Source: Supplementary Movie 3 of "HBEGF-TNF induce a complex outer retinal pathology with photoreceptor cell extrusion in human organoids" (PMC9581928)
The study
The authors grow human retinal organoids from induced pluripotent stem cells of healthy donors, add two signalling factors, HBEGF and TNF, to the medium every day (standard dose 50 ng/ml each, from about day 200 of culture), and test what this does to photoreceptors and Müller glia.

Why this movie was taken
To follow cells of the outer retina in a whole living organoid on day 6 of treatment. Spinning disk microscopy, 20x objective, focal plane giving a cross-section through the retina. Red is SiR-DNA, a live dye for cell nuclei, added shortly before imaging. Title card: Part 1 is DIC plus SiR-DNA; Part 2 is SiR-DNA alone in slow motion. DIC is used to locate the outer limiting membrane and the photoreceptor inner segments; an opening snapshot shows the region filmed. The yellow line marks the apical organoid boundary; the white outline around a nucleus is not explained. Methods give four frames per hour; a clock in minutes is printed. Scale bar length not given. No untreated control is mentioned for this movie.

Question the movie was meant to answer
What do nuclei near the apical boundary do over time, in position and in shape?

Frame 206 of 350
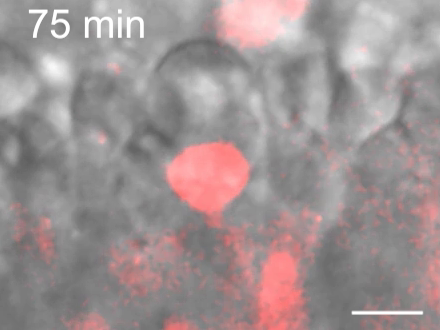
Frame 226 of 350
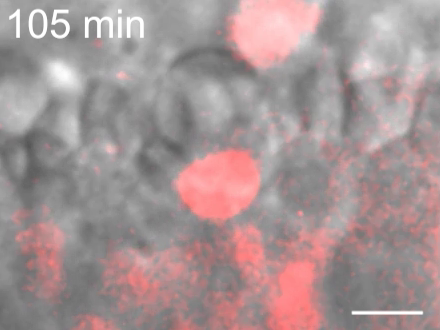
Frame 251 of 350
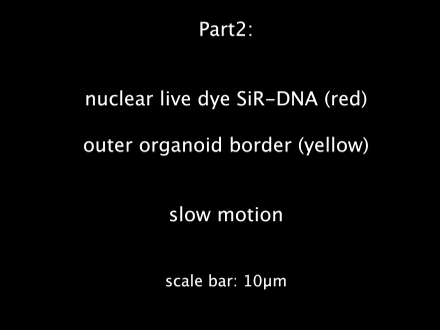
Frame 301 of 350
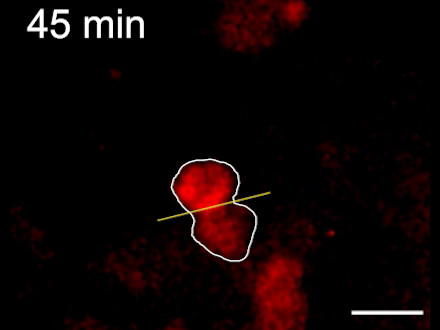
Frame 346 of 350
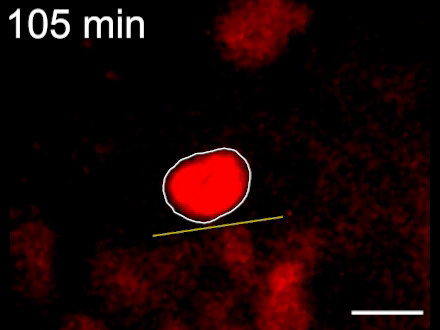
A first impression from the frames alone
SiR-DNA rises sharply in the apical lobe between 45 and 60 min, with a step in signal at the waist. Seen: at 45 min the apical lobe is moderately brighter than the basal lobe. One interval later it is near saturation, while the remnant on the basal side of the same outline stays dim. Inference: uniform dye uptake by one nucleus would not produce such a step. Possible causes are local chromatin compaction or crowding, altered dye access after the envelope is strained, or a rounder, thicker lobe in better focus. If chromatin state changes during passage, squeezing itself could injure or alter the cell.

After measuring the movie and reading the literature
DNA dye brightens in an escaping nucleus
In the one nucleus filmed here, as it squeezed out of a treated human retinal organoid, the part already outside showed more DNA-dye signal than the part still inside, building up over several images rather than in one jump; why it brightens was not tested, and extra dye reaching the exposed part or a better optical view are likelier than tighter DNA packing.

No test that would settle the cause can be run on these files: the display is clipped at both ends, there is one plane per time, and the only label is a dye that must be taken up.

When this photoreceptor nucleus left the treated organoid it became hourglass-shaped, and its outer lobe was brighter than its inner remnant. That is real in 1 of 1 nucleus here: outer/inner means 72/47, 112/82 and 157/92 at 15, 30 and 45 min, with little clipping, dropping within about 1-2 um of the waist. The claimed sharp rise from 45 to 60 min is overstated. Unclipped percentiles make that step 1.3 to 1.9 times the previous one, on a ramp begun by 15 min. With Part 1's scaling the step vanishes.

A fixed amount of stained DNA packed tighter should shrink. Displayed signal instead rose at least 1.6-fold between 45 and 75 min with area steady, and visible signal leaving the inner lobe covers perhaps a third to half of the outer gain from 45 to 60 min, depending on the unknown black offset. New dye signal is therefore the leading reading, at about even odds. Low-dose Hoechst-type dyes are delivery-limited in tissue, and SiR-Hoechst is slow and pump-sensitive. Better optics outside the tissue is the main rival: in Movie 2 the outlined area doubled as the nucleus brightened.

Several results limit this. Movie 2 brightens around exit, making 2 of 2 nuclei from one organoid, but has no abrupt step: lobes are equal at 30 min and graded at 45. Non-extruding tissue does not keep pace with the exiting nucleus in either movie at the critical time, and the control organoid has no outer-bright gradient, so general loading is not enough. In Movie 4 only 15 of 33 detections outside the HT organoid outshine every detection just inside (0 of 20 in control), and some deep blobs are equally bright; brightness is not a simple sign of being outside. Membrane leak is open, as the fluorescein channel is too blurred.

The source paper prints the asymmetry in Fig. 3c without comment and calls ectopic nuclei 'brightly' labelled in a legend. The nearest opened work is dye penetration in spheroids; what remains new is a difference inside one nucleus. Constricted cancer nuclei keep constant mean H2B signal, against bulk compaction. SiR-DNA brightness should not be read as chromatin state here. A histone reporter with unsaturated stacks, or dye at equilibrium with an efflux blocker, would decide.

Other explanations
(1) Focus, section thickness, less scattering outside tissue: about 30%. For: 20x/0.8, 2 um slices; in Movie 2 outlined area doubles (5783 to 12045 px) as it brightens, as when a larger section comes into focus; whether slices or projections are shown was not found. Against: in Movie 3 area is steady from 45 to 75 min while signal rises; needs an optical change sharp at the waist.
(2) Membrane or envelope damage, or early death (about 15%, counted inside the leading 50%). For: deep small blobs in Movie 4 are very bright without being outside (maxima 194-229), so bright can mean pyknotic. Against: authors report about 1.5% of extruded cones and rods TUNEL-positive, most looking healthy. Fluorescein test inconclusive (nuclear/ring green 0.92-1.05 for ectopic blobs, blurred).
(3) Chromatin compaction in the leading lobe: about 12%. For: step steepest at the waist. Against: neither exiting nucleus shrinks; in Fig. 3e2-5 about 5 nuclei outside are round and pale and 1 is marked dead (small sample, day 10, other cells); in 2 um channels whole-nucleus H2B mean and area stay constant, and the trailing half becomes more heterogeneous (PMC11574006). Fluorogenic-dye effects of compaction not excluded.
(4) Two overlapping nuclei: about 5%. Against: basal area falls as apical grows and one nucleus remains; CLEM hourglass nucleus in Fig. 3e7.
(5) Clipping and display scaling: shown to distort timing and folds; cannot create the unclipped 15-45 min lobe difference. Remainder about 3% unknown.

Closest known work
Nearest opened: PMC1977212 (by keyword), delivery-limited Hoechst 33342 gradients in spheroids, outer cells brighter for at least 3 h. Same: exposure sets DNA-dye brightness. Left as new: a difference inside one nucleus crossing a tissue border, 1 abrupt and 1 graded case. 
PMC4600740 (opened by keyword): SiR-Hoechst uptake time, verapamil effect; no extrusion. 
PMC11574006 (opened by keyword): nuclei in 2 um channels, H2B mean and area constant, lobes differ in heterogeneity; cancer cells, histone reporter, no bright leading lobe in the passages read. 
PMC5962532 (opened by keyword): SiR-Hoechst causes DNA-damage responses at 0.25-1 uM (150 nM here). 
PMC9581928: source, opened. 
Search openings only, not opened: PMC12583611, PMC12669966, PMC8356022, PMC10597801.

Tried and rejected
Isolated jump at 45-60 min: unclipped percentiles show only moderate acceleration. Part 1 as an unclipped copy: clips earlier. My earlier 'sevenfold rise' and 'at most 35% transferred': withdrawn as firm numbers because black level is clipped. My earlier Movie 4 'twice as bright outside' from pixel percentiles: withdrawn, since the green-based mask dropped dark outside pixels; per-detection counts replace it, and detections include debris. General dye gradient: absent in control. Fluorescein leak test: inconclusive. Top cell as reference: cropped and changes identity.

